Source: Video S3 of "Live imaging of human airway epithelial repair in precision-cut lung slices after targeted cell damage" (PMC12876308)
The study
The authors use a femtosecond laser to destroy about ten neighbouring airway epithelial cells in living human lung slices, 300–400 µm thick, cut from tumour-free parts of resected lung. They then film the tissue for hours under culture conditions (37 °C, 5 % CO2).

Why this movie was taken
It follows one injured airway with nuclei and live cells labelled; a separate movie shows an uninjured control. Hoechst (red) marks nuclei and Calcein-AM (green) marks live cells; overlap looks yellow. No marker specific to a cell type is used. The paper describes the epithelium as a layer lining the open airway lumen. Single panel, two-photon microscopy; each frame is a maximum projection of planes within ±25 µm of the ablation plane. The file opens with a title card, then runs from before ablation to 7:10 h after it, with the time printed in the frames; the exact frame interval for this movie is not stated (10–60 min in the methods). Scale bar 50 µm.

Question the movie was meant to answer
What happens at and around the damaged site over the hours after ablation, and how do the labelled cells there behave?

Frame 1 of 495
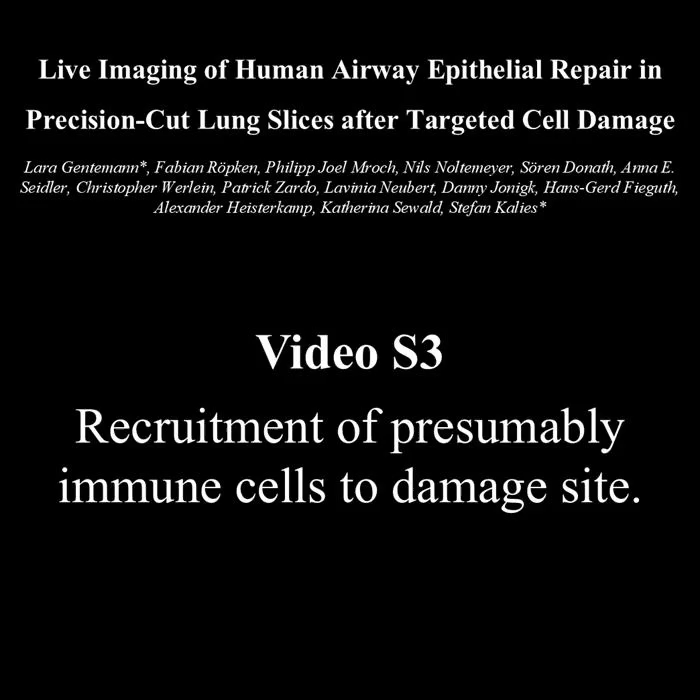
The human airway epithelium is a barrier of ciliated, secretory and basal cells, sealed to one another by junctions and anchored to a basement membrane, with the open lumen on one side and connective tissue containing vessels, fibroblasts and resident leukocytes on the other. In other work, a small gap in such a layer is closed when neighbouring cells spread and migrate over it, while dying cells release ATP and other danger signals that draw in macrophages and neutrophils. A lung slice keeps this local architecture but has no blood flow, so any responding leukocytes must already be in the tissue or its trapped vessels.

The laser will kill about ten neighbouring cells, testing how the survivors and nearby motile cells respond. Living cells cleave Calcein-AM and retain the product while their membranes stay intact, so its loss will report lysis; Hoechst marks DNA in living and dead cells alike. Neither dye identifies cell type.

No tissue is visible yet, so its starting state cannot be judged: this is the title card, announcing recruitment of "presumably immune cells". That is the authors' interpretation, and convergence on the wound would have to be distinguished from epithelial migration, passive drift or dye redistribution.

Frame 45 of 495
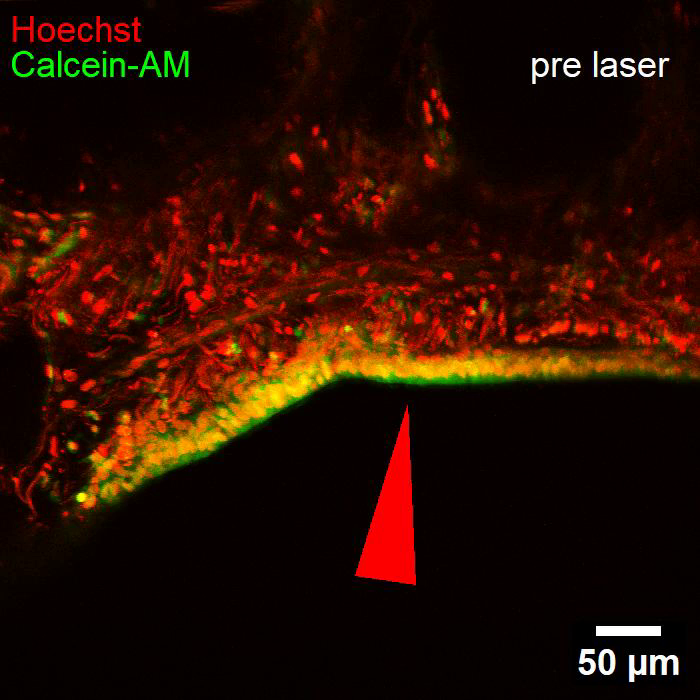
Before injury, the airway epithelium is a living, unbroken barrier. Its cells retain Calcein along the whole lumen edge, so their membranes are intact and their esterases active. Their crowded nuclei lie in a band set back from the lumen, leaving a thin, nucleus-free Calcein rim. This is probably apical cytoplasm, perhaps with cilia, as expected of a polarised, pseudostratified layer. The arrowhead marks the intended target, where the sheet is still continuous, and no labelled cells are visible in the lumen.

In the connective tissue beneath, most nuclei have little Calcein around them. Those cells may be dead or damaged by slicing, or may simply load or retain the dye poorly. The wavy strands in the Hoechst channel are probably matrix fibres rather than nuclei. A few compact Calcein-bright cells already sit under the epithelium; they could be resident leukocytes, but shape alone cannot identify them. Later recruitment must therefore be judged against this existing population.

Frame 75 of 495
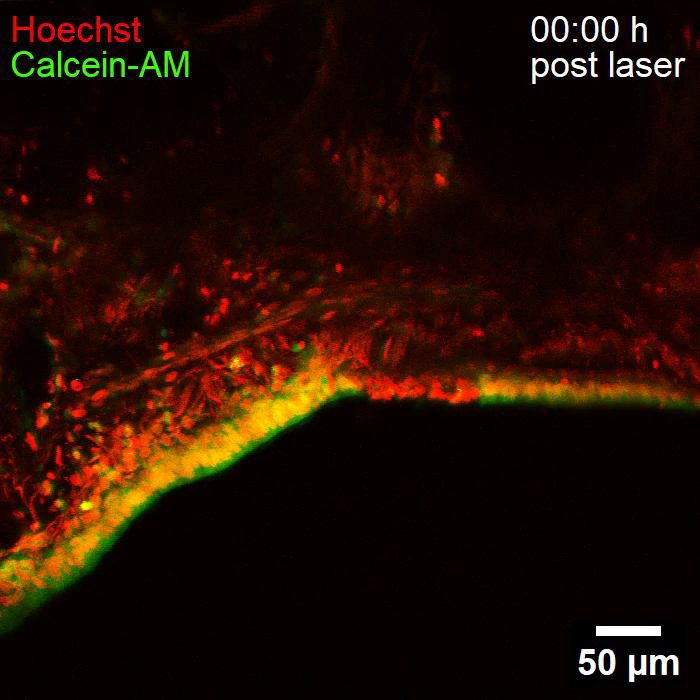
The laser has killed a sharply bounded stretch of epithelium, but the corpses still fill the gap. Along about 90 µm of the lumen edge the cells have lost Calcein, including its apical rim, while their Hoechst-stained nuclei remain as a ragged, crowded row. Ruptured membranes probably let the dye escape within the short time between injury and this image. Bleaching could also dim Calcein, so lasting loss would strengthen the case for lysis. The nuclei stand out partly because the overlapping Calcein is gone, and leaky membranes may also admit more Hoechst.

Neighbours at both margins keep their Calcein, so the damage stayed local and the dye did not drain across cell junctions. The barrier has probably lost its seal here, though no label tests this and no cells have detached into the lumen.

No recruitment or epithelial spreading is evident yet. The tissue or focal plane shifted between images, so the altered connective-tissue pattern cannot be read as migration.

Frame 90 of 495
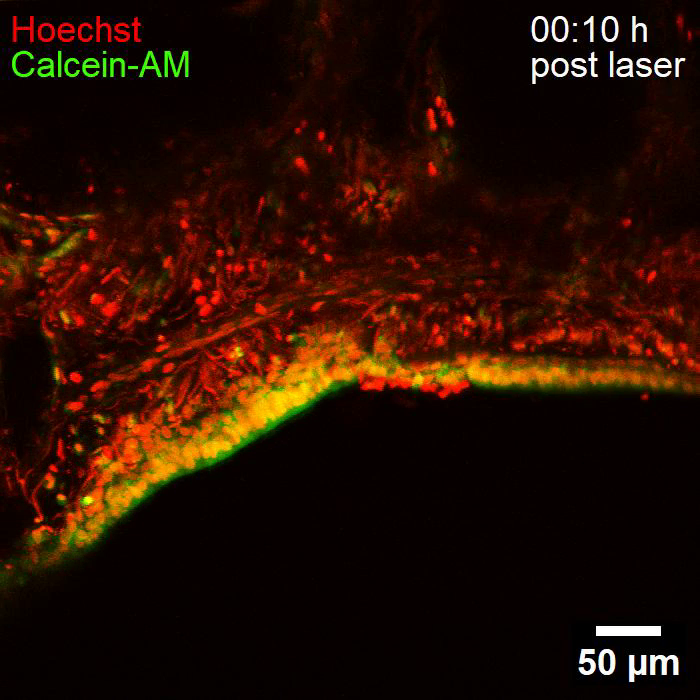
The epithelium appears to be pushing its dead cells toward the lumen while living cells occupy the base of the wound. Within ten minutes, the Calcein-negative nuclei have shifted from level with their neighbours to clumps projecting into the airway, still attached. Their continued lack of Calcein supports lysis over transient bleaching.

Between these corpses and the connective tissue, a thin, uneven Calcein-positive layer now links the two margins. Neighbours meeting from both sides would each have to cover about 45 µm at over 4 µm/min, fast for epithelial migration. Surviving basal cells, perhaps with some spreading at the margins, are therefore more likely; fast leukocytes could also contribute. If basal cells survived, the earlier picture of corpses filling the gap was too complete.

The tissue or focal plane has shifted again, so this layer may partly be living cells from another depth, and the extra connective-tissue nuclei are not evidence of recruitment.

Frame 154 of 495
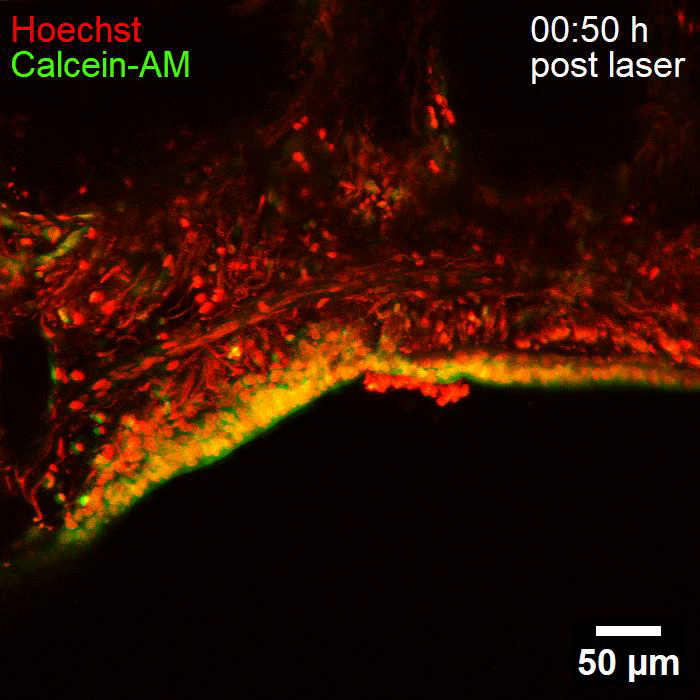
The living epithelium is consolidating beneath its dead cells, though not steadily. The Calcein-positive layer fades around 0:30 h, to about half the flank's brightness at its weakest point, then recovers and is a little brighter and more even by 0:50 h than at 0:10 h. It now contains Hoechst overlap, so it probably includes whole cells rather than only thin protrusions; the dip may be cells rearranging or a small depth change. The blunt margin away from the bend in the airway wall now tapers into the wound by roughly 30 µm. That is just under 1 µm/min, a plausible pace for epithelial spreading, unlike the rapid bridging considered earlier. Surviving basal cells could still contribute.

The corpses have gathered into a thicker clump that projects several micrometres further into the lumen but remains attached. Lysed cells cannot crawl, so living cells probably lift them by moving underneath and contracting, though no actin marker tests this. A thin Calcein edge is beginning to separate the two, but whether the barrier has resealed is unknown.

Calcein-bright cells in the connective tissue show no clear convergence on the wound yet.

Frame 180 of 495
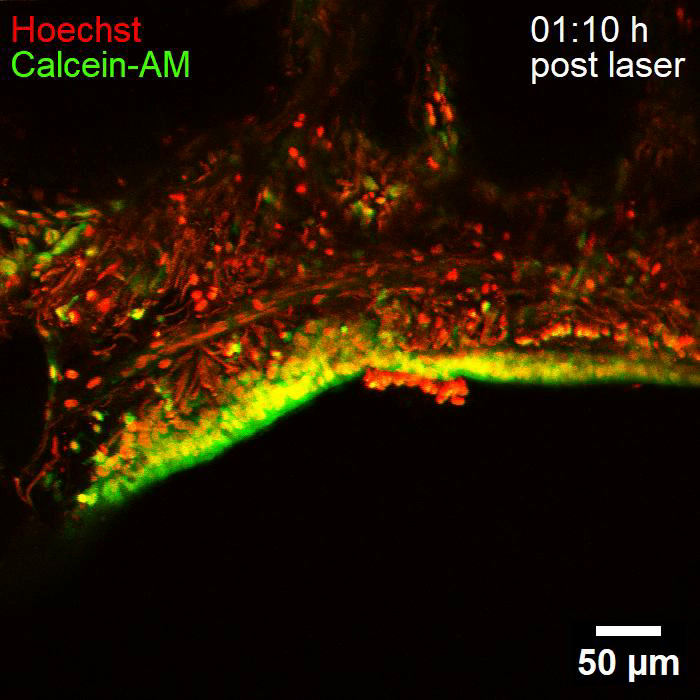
The living cover holds while the dead cells above it go on peeling away at one end. Over these 20 minutes the bridge still spans the base of the wound. The corpses on the bend side barely move, but those away from the bend swing from about 11 to 16 µm past the line of the neighbouring surface, and their end is starting to curl. The bridging cells lack the broad, nucleus-free Calcein rim of the intact flank on the bend side, so they have probably not rebuilt a tall, polarised epithelium.

Calcein rises about 1.6-fold in the last ten minutes throughout the slice, far from the wound as well as near it, while Hoechst drops slightly. An uninjured airway filmed in the same study shows a similar abrupt step, so imaging settings or dye loading are likelier than a wound response. Most of the corpse cap stays Calcein-poor despite the rise, strengthening the case for lysis, but a small bright spot at its bend-side edge could be a living cell or trapped dye.

Many connective-tissue cells now show Calcein almost where they already sat, so they were revealed, not recruited. The earlier suggestion that poorly labelled cells there might be dead was too pessimistic for some. No convergence on the wound is evident.

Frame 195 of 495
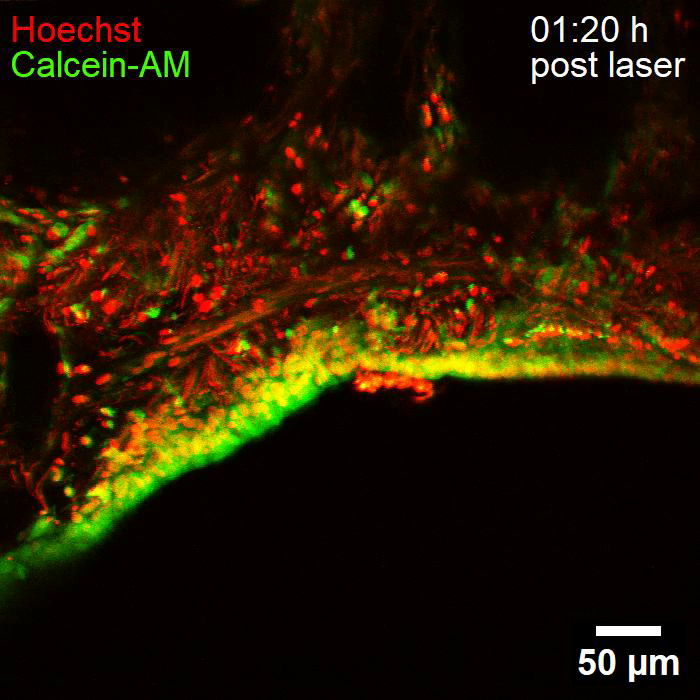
The wound stays bridged by living cells while its cap of dead cells shrinks and begins to carry Calcein. The clump now occupies about 60 µm of the lumen edge instead of just over 80 µm, mostly because its end away from the bend is gone or drawn in, leaving a small hooked tip. Some corpses may have been shed or pulled together as the living sheet contracts beneath them, but no detached debris is visible.

Several small Calcein-positive spots now line the cap's lumen face, brightest at the bend side. Lysed cells should not regain the dye, so a few living cells may be among or on the corpses: surviving epithelium or arriving leukocytes. Autofluorescence is another possibility; in airway organoids it appears at once after ablation (PMC10514509), whereas here the cap was dim at first.

A change in depth is large at this moment. At the far bend-side end, some 60 µm of epithelium appears within ten minutes, already complete with nuclei and an apical Calcein rim. Migration could not build that so quickly, so this is existing tissue coming into view.

More compact Calcein-bright cells also appear at scattered sites in the connective tissue along with the shift, so recruitment there is not shown. The bridge still lacks the thick apical rim of the intact flank.

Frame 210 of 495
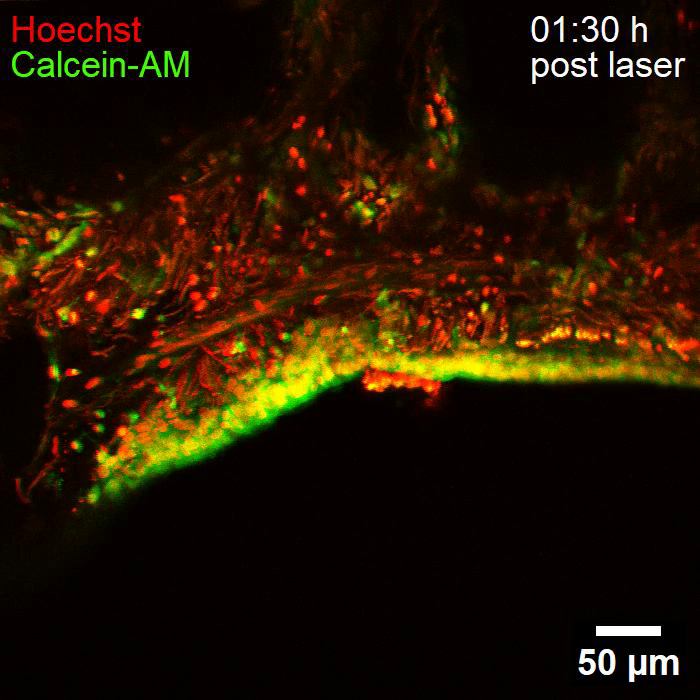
The repair holds its covered state, with living cells still bridging the wound beneath an attached cap of mostly dead ones. The cap is still about 60 µm long, and Calcein-positive spots persist along its lumen face, so its mixed content does not depend on the momentary change of plane. Its hooked tip is now a blurred stub pointing into the lumen, probably swinging out of the imaged depth. Its nuclei look less distinct, perhaps because the corpses are packing together or breaking down, but a small focus change could do the same.

The far bend-side epithelium that came into view last time has vanished in both dyes at once, with no debris. That is loss from the imaged depth, not death, and the connective tissue again looks much as it did twenty minutes ago. Since the cap did not regain its earlier length of about 80 µm when the plane returned, real compaction, bending or partial shedding is more likely than a depth effect.

Beneath the flank away from the bend, a row of cells now shows clearer Hoechst overlap with Calcein. They already lay there, so recruitment is still not shown.

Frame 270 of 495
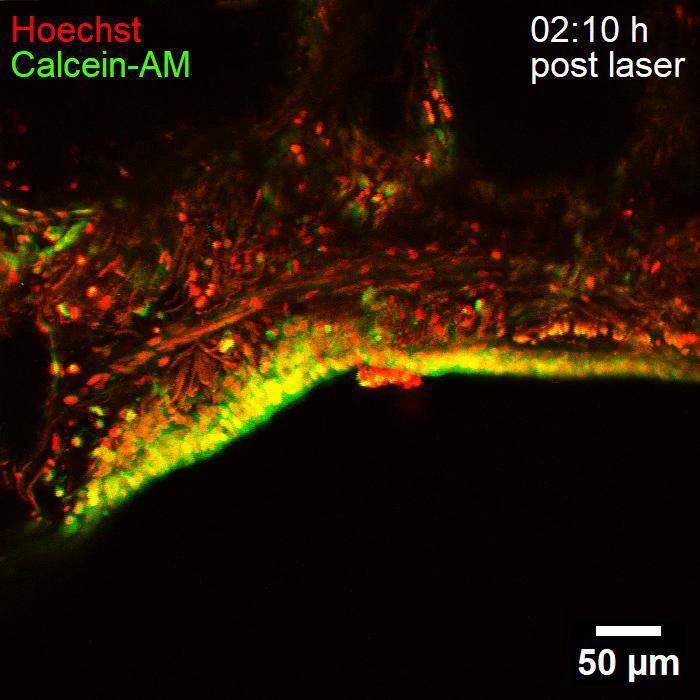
The wound remains covered while its cap of corpses becomes shorter and more mixed with living-cell signal. The cap has shortened from about 60 to just over 50 µm, again mainly at the end away from the bend. A faint, out-of-focus Hoechst haze now lies just below that end where the hooked stub had been, so part of the missing material probably bent out of the imaged depth rather than being cleared. The Calcein-positive spots have spread into a row along the cap's lumen face, more than the general rise in the connective tissue would explain. They could be surviving epithelial cells or early leukocytes; none was seen arriving.

A small Hoechst-positive fragment appeared free in the lumen at 1:50 h, well clear of the wall, then disappeared. It is the first visible debris and could be a shed corpse or its nucleus, but its detachment was not seen.

Beneath the cap, living cells still link the margins, although Calcein is weaker over the bend-side half. Thinning or poor dye retention is possible, but the bend-side flank also lengthened and sharpened as tissue from another depth came into view, so a focus change is at least as likely.

A compact Calcein-bright cell beneath that flank stays almost in place. No cell in the connective tissue can be followed toward the wound, so recruitment remains unproven.

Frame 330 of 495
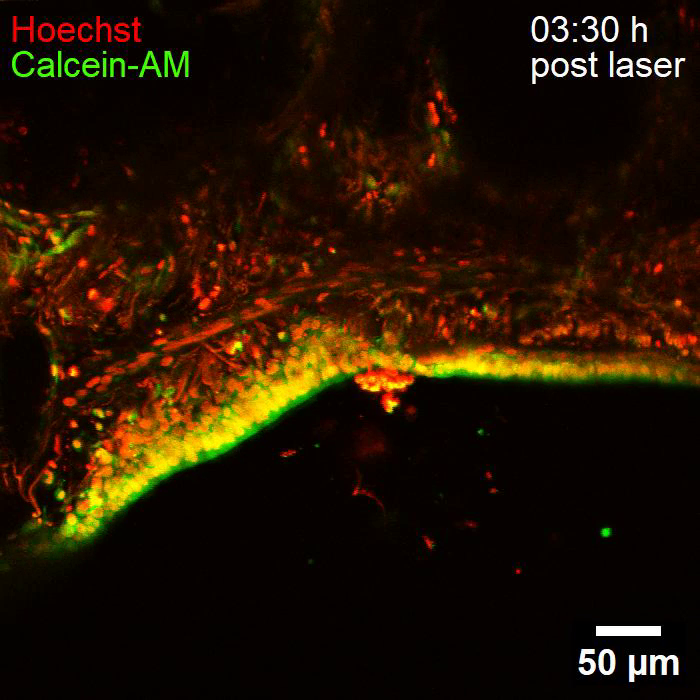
Living material is now reaching the corpse cap from the airway lumen rather than through the connective tissue. Until 3:10 h the cap packed slightly, from just over 50 to about 45 µm, while the Calcein-positive spots already on it kept gaining. By 3:30 h a cluster about 15 µm across hangs from it, with Hoechst and Calcein overlapping. Lysed cells should not regain Calcein, so some of this material is probably living: leukocytes joining the corpses, or surviving epithelial cells being extruded.

Scattered small bodies appear in the lumen at the same time, including a round Calcein-bright one of about 8 µm, a plausible leukocyte size. Others show mainly Hoechst and may be debris or dying cells. The tissue beneath keeps nearly the same pattern over these 20 minutes, so a shift of the slice does not explain them. They moved into the imaged depth: a faint haze near the wound at 3:10 h was probably some of the material approaching. None can be tracked, so drift fits as well as chemotaxis. An uninjured airway in the same study stayed almost free of such bodies for nearly eight hours, which suggests a link to the injury, though one control cannot prove it.

In the connective tissue, the compact cell beneath the bend-side flank changes outline but hardly travels. The living bridge persists beneath the cap.

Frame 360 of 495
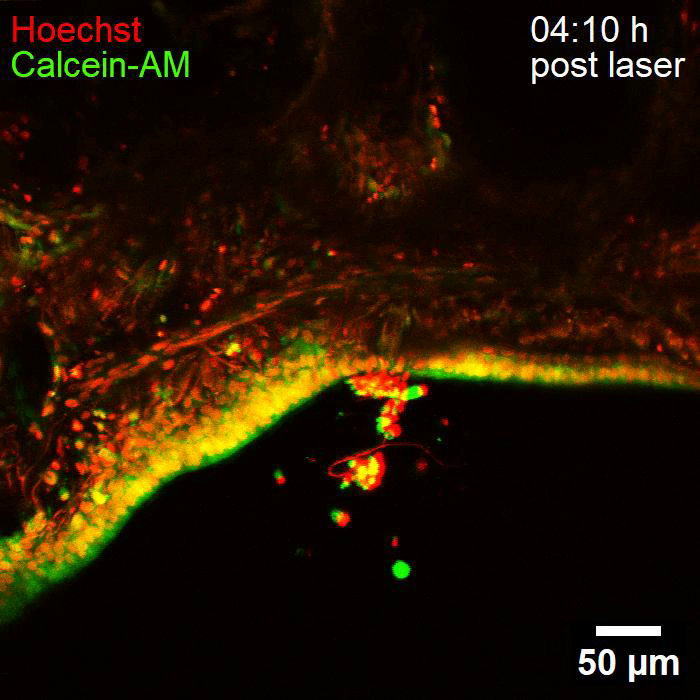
Living cells are probably gathering on dead material in the airway lumen, both at the corpse cap and away from the wall. Between 3:50 and 4:10 h, an elongated Calcein-bright cell appears at the cap's edge away from the bend, while the hanging cluster lengthens into a chain with more Calcein-positive spots. A separate clump, about 25 µm across, gains Calcein too, and its one elongated bright body gives way to several rounder ones. Elongated and changing shapes favour motile leukocytes, perhaps neutrophils or macrophages, over passive debris or extruded epithelium. They may be engulfing corpses, but Calcein beside Hoechst does not prove uptake.

The clump lies where a hazy Hoechst body and part of a looping strand were visible at 3:30 h, so some of it probably drifted into focus. The strand could be mucus, DNA or a fibre. No cell can be followed to the wound, leaving chemotaxis unproven.

The living bridge persists, still without a thick apical rim.

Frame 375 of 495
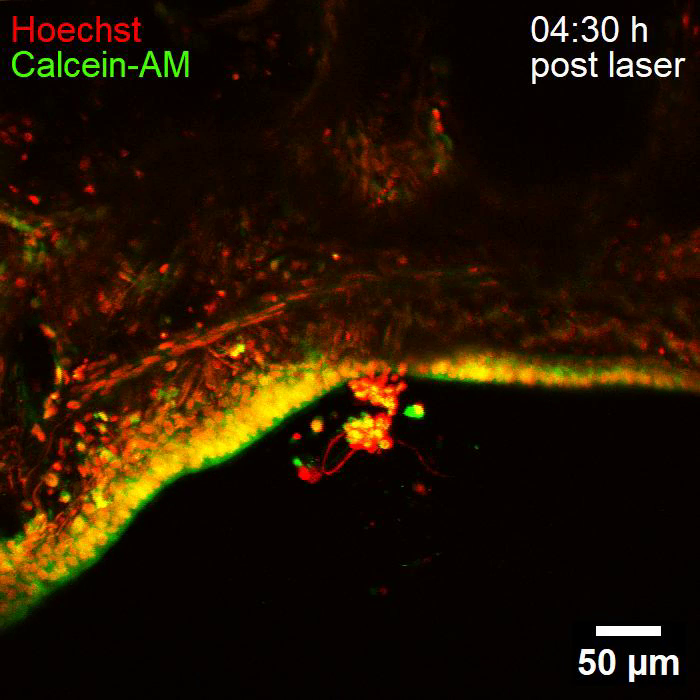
Living cells appear to be aggregating at the wound's lumen side just as the epithelial cover beneath loses Calcein. The separate clump is no longer where it was, and a mass of rounded bodies with overlapping Hoechst and Calcein now sits about 30 µm nearer the wall, touching the corpse cap. If it is the same clump, it moved at roughly 1.5 µm/min and absorbed or displaced the hanging chain. Living cells are probably mixing with the corpses.

A bright cell resembling the one at the cap's edge now lies about 15 µm further into the lumen. These opposite movements argue against uniform slice drift and are compatible with motile leukocytes, though uptake is not shown. The strand's loop is also pulled into a new shape while its far tail moves little, so cell traction, mucus recoil or local fluid flow could have carried the clump.

The bridge can no longer be called evenly living. At the margin away from the bend, a stretch of about 15 µm falls below half the neighbouring flank's Calcein, down to roughly 0.4 of it, while Hoechst-positive, Calcein-poor nuclei lie along the wound. The cover may be thinning, losing dye, dying or parting as the mass pulls. The connective-tissue pattern is also drifting, so a change of depth could contribute.

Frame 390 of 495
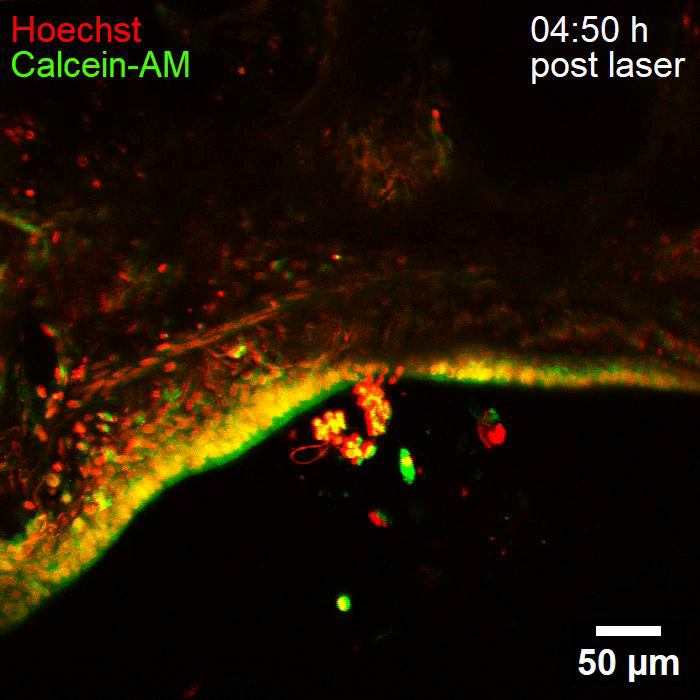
The cells on the wound's lumen side are rearranging rather than simply piling up. The mass that had joined the corpse cap now forms two lobes; one lies about 20 µm toward the bend-side epithelium, so the merger I described was loose or partly reversible. The cap has changed from a broad mound to a column about 45 µm long, with a narrower foot on the wall and more Hoechst-Calcein overlap. Living cells, probably leukocytes, may be pulling on the corpses and detaching them, though ciliary flow or mucus recoil could do this too.

If the Calcein-bright cell is the same one, it has moved about 40 µm further into the lumen, roughly 2 µm/min, and elongated along its path. That suits leukocyte motility, but takes it away from the wound. Another bright, rounded cell and a mainly Hoechst-positive body appear untracked, so drift through the imaged depth remains possible.

The epithelium barely shifts, but its cover weakens further: about 25 µm at the margin away from the bend now falls below half the flank's Calcein, down to about 0.3. Whether living cells still span that stretch cannot be judged. The bend-side part of the wound keeps a thin, dimmer layer.

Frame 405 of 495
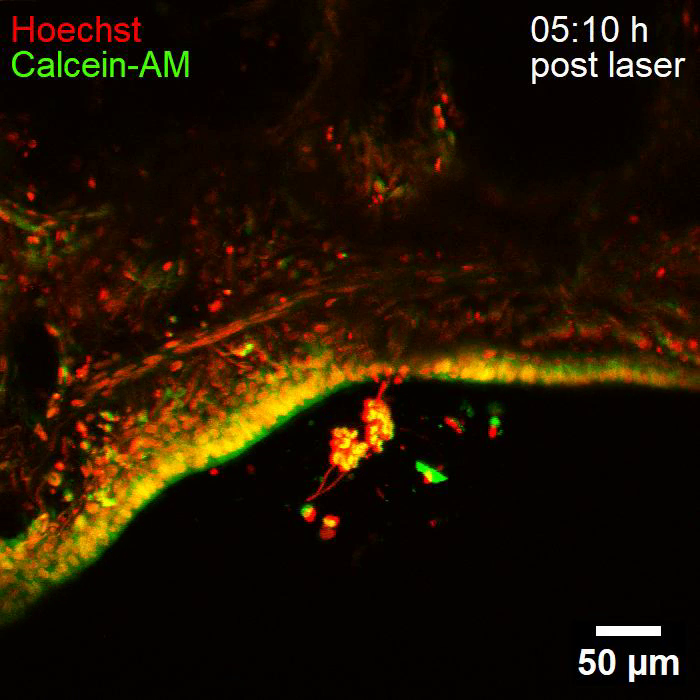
The wound is shedding its dead-cell cap. The mass that stood directly on the epithelium has moved about 15 µm into the lumen and now hangs from a thin Hoechst-positive stalk of similar length, perhaps stretched chromatin from corpses or DNA-rich mucus. A few nuclei remain at the stalk's foot, so clearance is incomplete.

The two neighbouring lobes have packed into one and touch the column again, so their separation was temporary. The strand's open loop has been drawn into a narrow, nearly straight V with two rounded Hoechst-Calcein bodies near its tip. Tension is therefore likely, from living cells pulling or from mucus and ciliary flow. The bright cell, if the same one, travelled about 20 µm along the lumen and became wedge-shaped. This strengthens the case for a motile leukocyte, though not for homing to the wound. A Hoechst-positive part at its edge could be its nucleus or captured debris.

As the cap lifts away it exposes a thin row of nuclei with little Calcein. A stretch of about 25 µm stays below half the flank's brightness, so the cap's departure does not reveal a healthy, closed layer, although the imaged depth may differ from the early one.

